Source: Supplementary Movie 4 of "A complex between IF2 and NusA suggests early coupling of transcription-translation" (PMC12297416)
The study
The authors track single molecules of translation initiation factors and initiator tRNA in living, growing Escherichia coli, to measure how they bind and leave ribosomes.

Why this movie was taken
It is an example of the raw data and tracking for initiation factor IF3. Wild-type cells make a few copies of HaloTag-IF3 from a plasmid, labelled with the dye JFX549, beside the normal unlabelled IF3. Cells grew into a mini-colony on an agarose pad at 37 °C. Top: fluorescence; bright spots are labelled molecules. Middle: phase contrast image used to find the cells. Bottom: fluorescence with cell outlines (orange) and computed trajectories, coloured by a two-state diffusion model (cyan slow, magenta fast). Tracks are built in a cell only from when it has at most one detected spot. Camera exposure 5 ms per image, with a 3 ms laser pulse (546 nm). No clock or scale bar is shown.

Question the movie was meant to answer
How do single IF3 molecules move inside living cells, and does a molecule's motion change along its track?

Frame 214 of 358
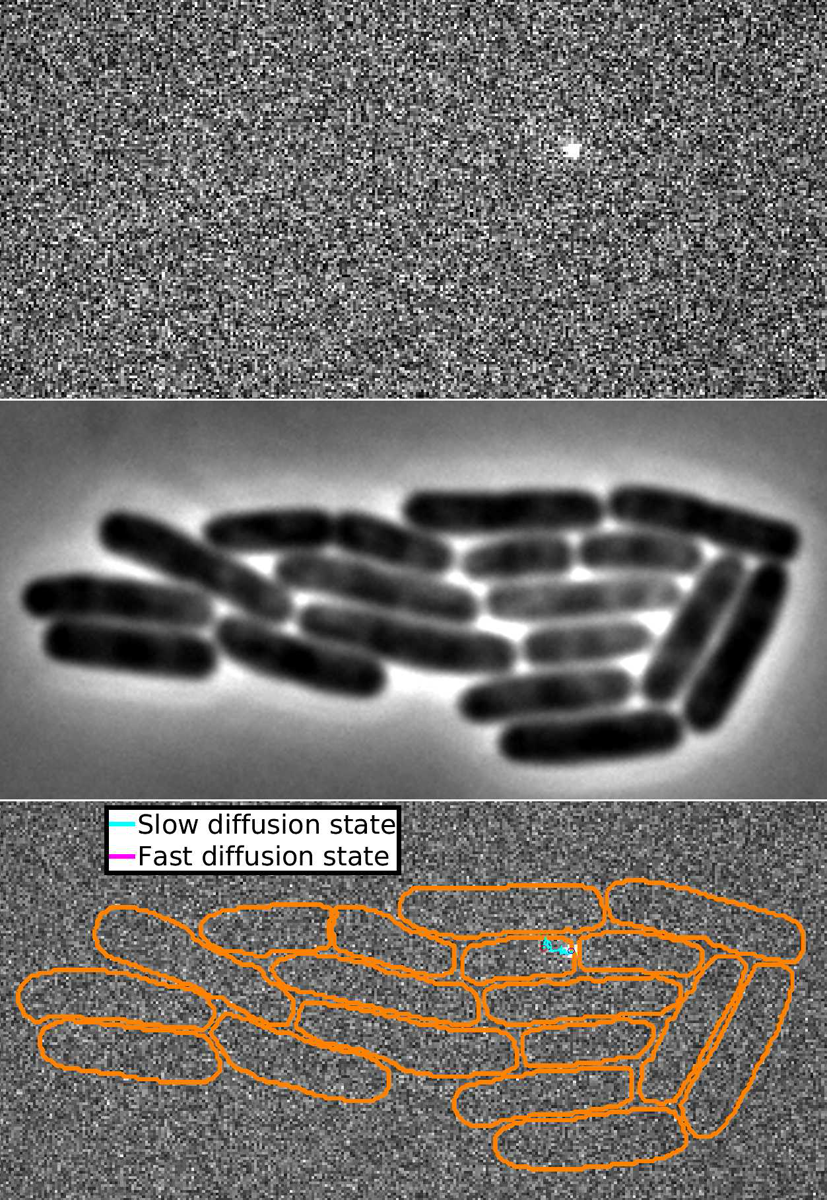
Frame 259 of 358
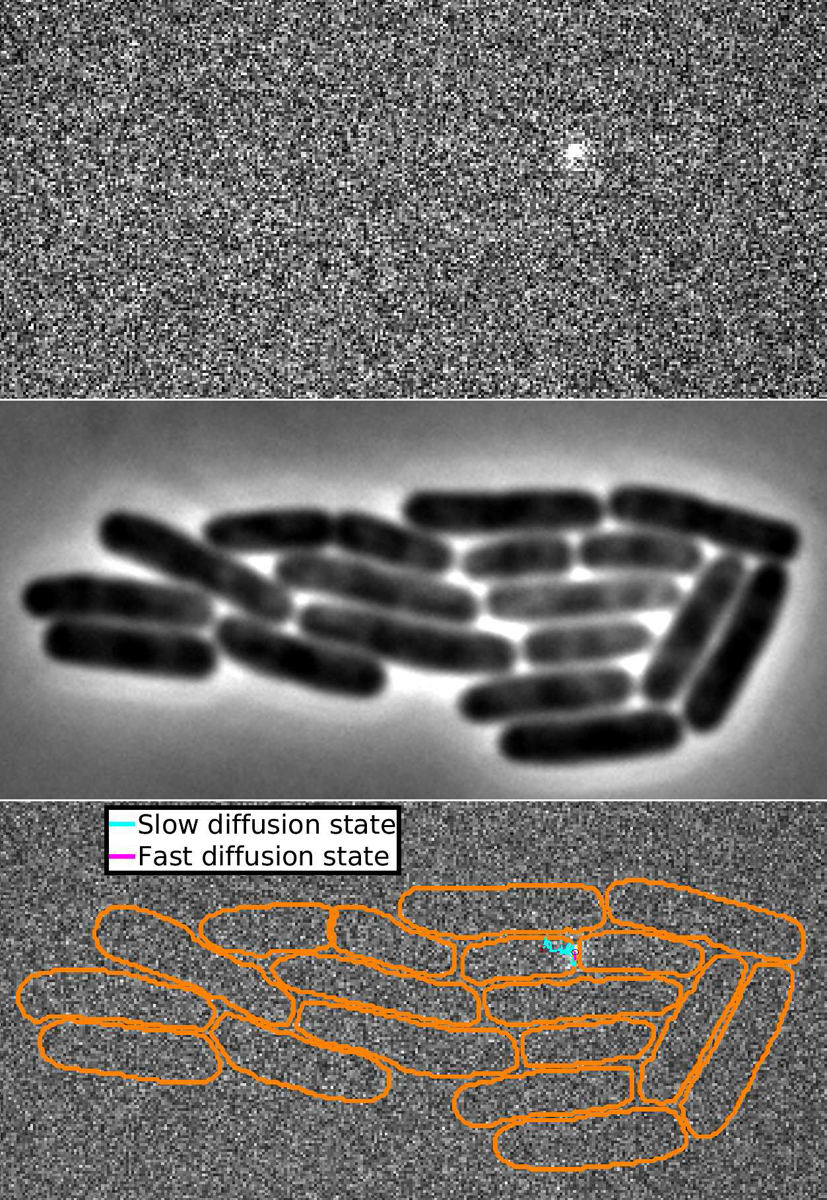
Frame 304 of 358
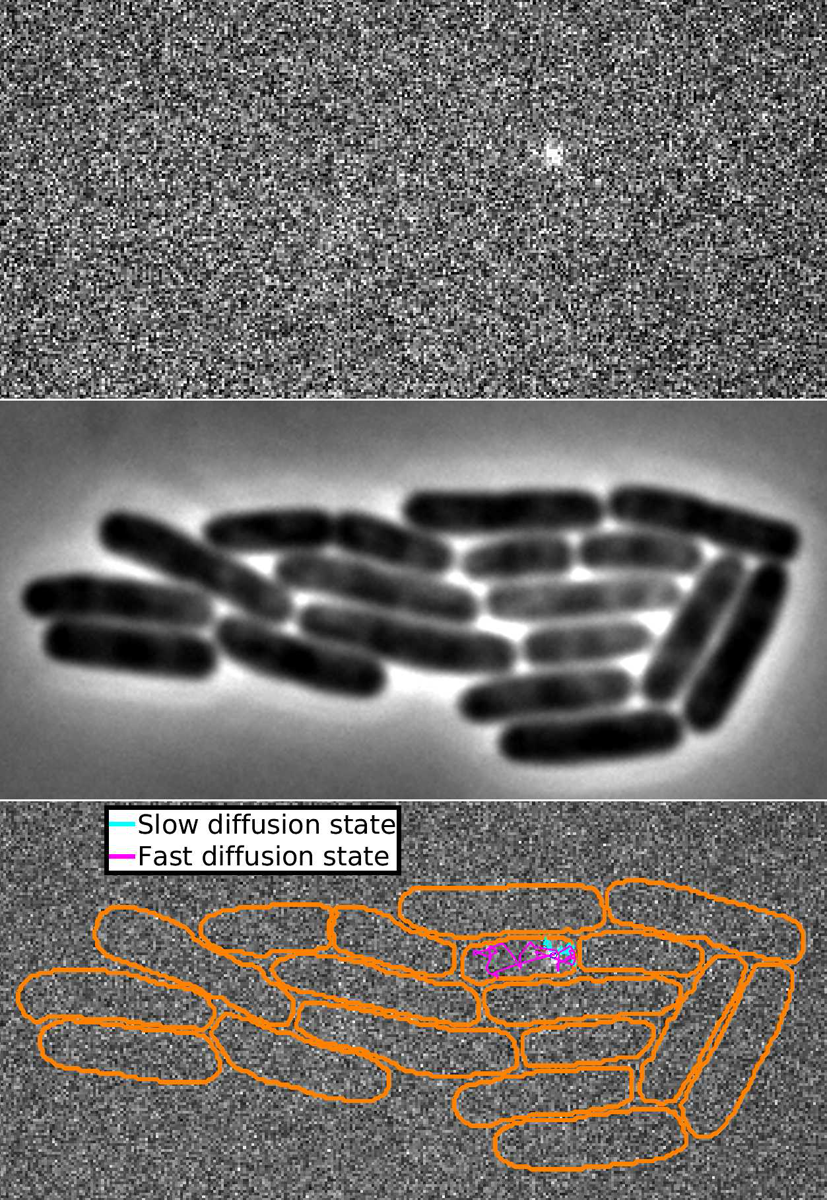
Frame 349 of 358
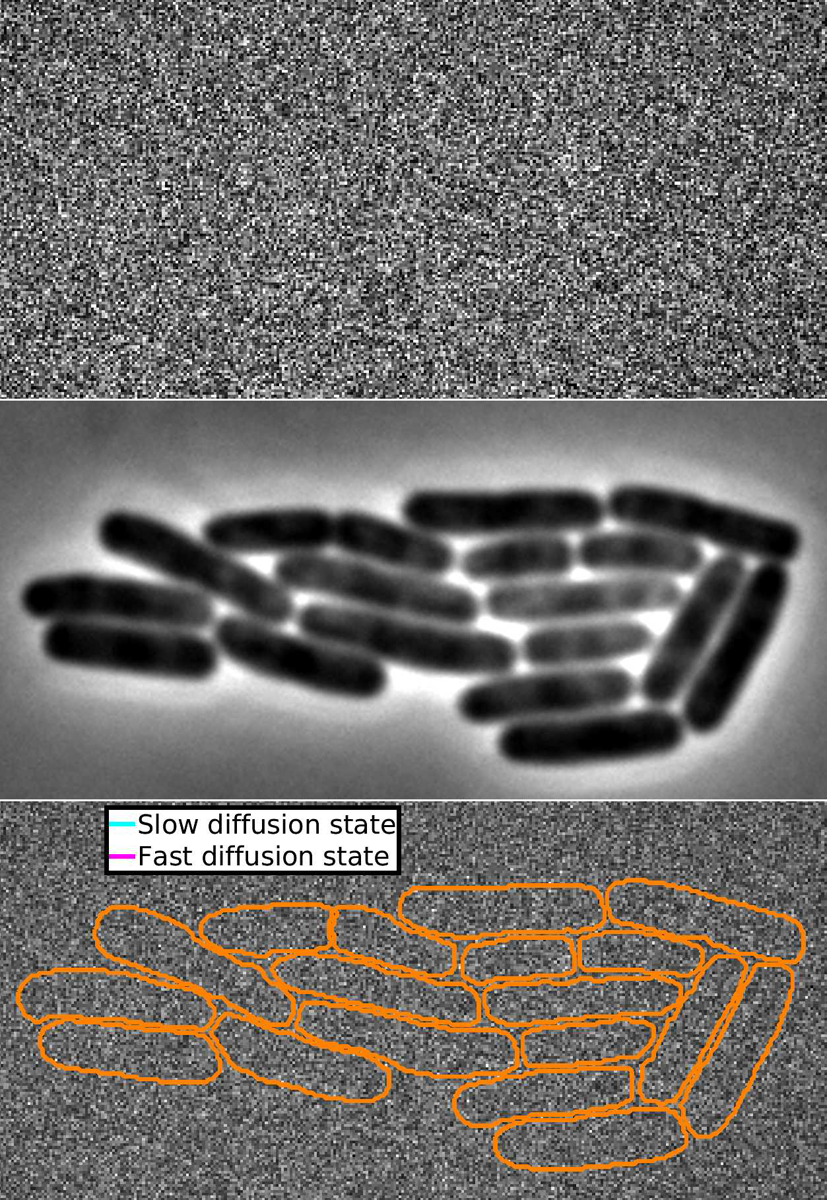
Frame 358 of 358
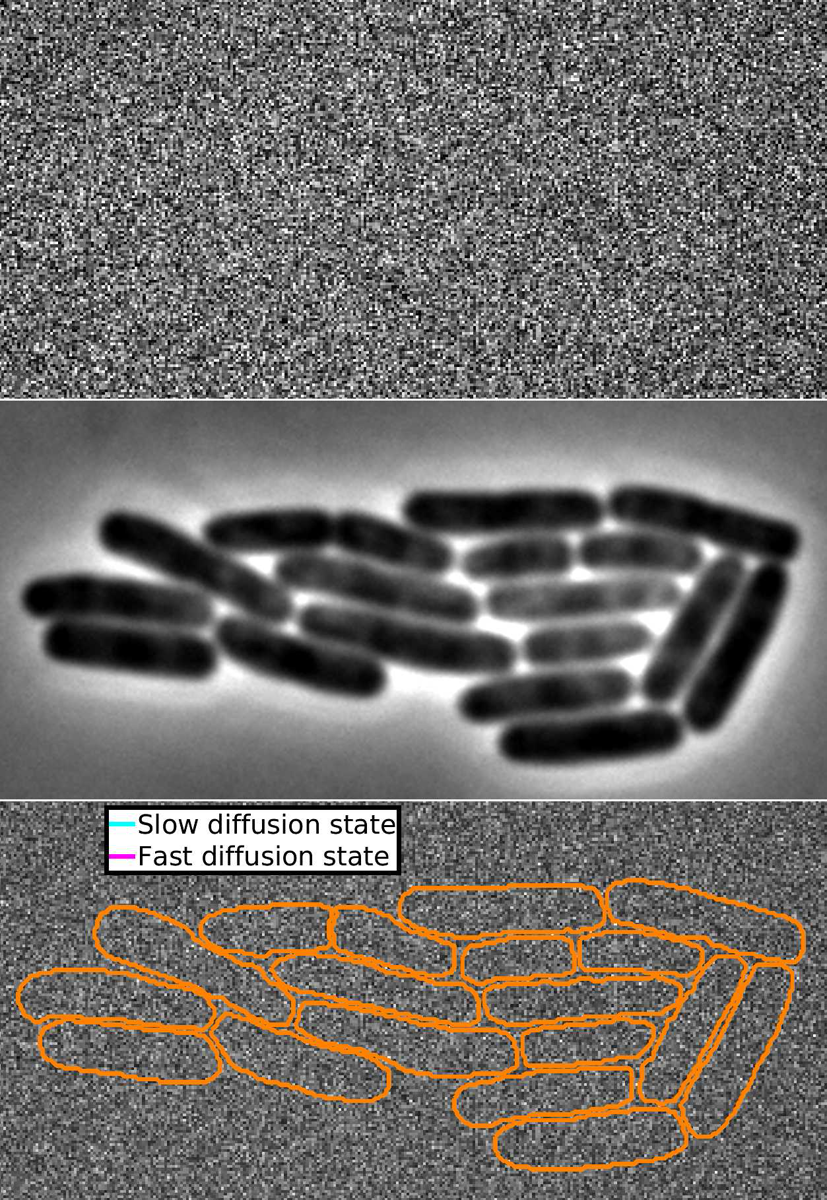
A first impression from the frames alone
IF3 release may happen in two stages: slow, then fast but local, then a rapid run along the cell. Seen: after a long slow track, IF3 gains a fast label yet stays in the half of the cell near its old site for roughly 75 ms. It then covers more than one and a half cell widths in about 10 ms and roams at the far end. A two-state model merges the local phase and the run. Inference: IF3 may first leave the mRNA while still on a small subunit, and only later leave the subunit as free protein. The local phase could equally be free IF3 that happened to turn back, repeated brief rebinding, or a long leap that hides a swap with a second molecule.

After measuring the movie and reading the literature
One IF3 release: free diffusion, not two stages
In the one track examined, a labelled IF3 molecule left a long slow phase, stayed near its old site for 16 steps and then crossed the cell, but it already moved at the speed of free protein while it was nearby, so the pause before the run does not show a separate stage of release.

The reader proposed that IF3 leaves mRNA while still on a small subunit, moves locally, and only later becomes free. What can be tested is one track in one cell. Tests on many aligned IF3 switches, a binding mutant and co-labelled subunits could not be run, so staged release in general stays untested.

Seen: a spot that is slow until about frame 258, stays in the right half until 275, and is 1.46 µm away by 277. The overlay point in 275 appears gap-filled, but the raw spot is visible in every frame.

Against the two-stage reading of this track: the local phase measures D 4.77 µm²/s (2.75-7.52), about seven to nine times the paper's IF-30S value of 0.5-0.7. No simulated 16-step track with D up to 2 reached it, in 20,000 per value. Its 16 steps are not slower than the 68 later ones (one-sided p=0.93), and the same test caught a planted stage at D 0.7 or 1 in all of 1,000 runs. Staying near the pole is expected of free molecules in 64-84% of simulations. The test is weak for a mild slowing: at D 4 it succeeds in 56%.

Measurements against plain free diffusion: the run is improbable at uniform D 5-7 (at most 0.002) and only 1-1.5% at 9. The paper's IF3 histogram has almost no steps that long. The window after the run is slow, D 1.47, with P 0.001-0.05. One other IF3 switch in this movie, in cell 6, speeds up gradually (p=0.038, uncorrected), though at D 1.7-2.3 rather than 0.7 and in crowded early frames. In the IF2 movies 0 of 4 testable switches do so. The cause of the run is untested: a swap, a lost frame or uneven mobility all remain open.

The source paper shows a track in this cell (Fig 1d) and its single switch near frame 258 (Supplementary Fig 4c), and proposes the IF-30S state while warning that exchange between these states cannot be resolved reliably at 5 ms. In vitro two-phase closing of IF3 before release (PMC8266586) is a different measurement.

I conclude, at about 85% and for this track only, that the local phase is free IF3. The paper's two-state label is adequate here, and the interest is low.

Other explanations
(a) IF3 on a free 30S during the local phase: under 2%. Against: never reproduced at D 0.5-2. For: only the order of events.
(b) Brief rebinding mixed with free motion: about 5% for the local phase, more plausible for the far-end window (D 1.47, chosen after looking). Untested.
(c) The run joins two molecules: about 6%. For: rarity of the step and the gap-filled point in 275. Against: one spot of similar flux throughout, nothing left behind on the right in 277. A bleach and blink-on in the same frame is not excluded.
(d) Dropped camera frames at 275-276: about 5%. Cannot be tested, no other molecule is visible.
(e) A cleavage fragment: about 2%. Suits the long step, which free HaloTag does make, but not a molecule that was slow for over 85 frames and again at the far end.
The percentages in (a)-(e) are judgement, partly overlapping: (c) and (d) concern the run, not the local phase.

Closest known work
PMC12297416 (source; opened) is nearest: same cell and switch plotted, and an IF-30S state proposed. Left as new: only the measurement that the local phase has free speed, which supports the authors' labelling.
PMC8986856 (opened): separates mRNA-bound from free ribosomal subunits in vivo at 0.25 µm²/s; no IF3.
PMC8266586 (opened): in vitro, IF3 closes in two phases before release on 50S joining; a shape change, not a diffusion stage in cells.
PMC5314786 (abstract in search only): fast and slow tRNA in live bacteria.
PMC7618293 (abstract in search only): slowly diffusing NusG-30S complex in cells.

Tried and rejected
Duplicate frames: none. Second molecule: none seen. Three and four states for this track: no 30S-like state. Long steps elsewhere: another IF3 molecule steps 0.98 µm at frame 66 (cell 1, D 4.1), so a long step need not follow release; cell 4 has many but its D of 10-25 suggests mislinking or a fragment. Three analysis runs failed or stopped early (24 memory, 28 segmentation; redone in 31). States of 113-119 µm²/s in the 30S movie are taken as linking errors. My filter for automatic switches missed this track's own switch, so it was cut by hand.
Not possible here: tracks of a 30S-binding mutant, labelled 30S in the same cell, many aligned IF3 switches.

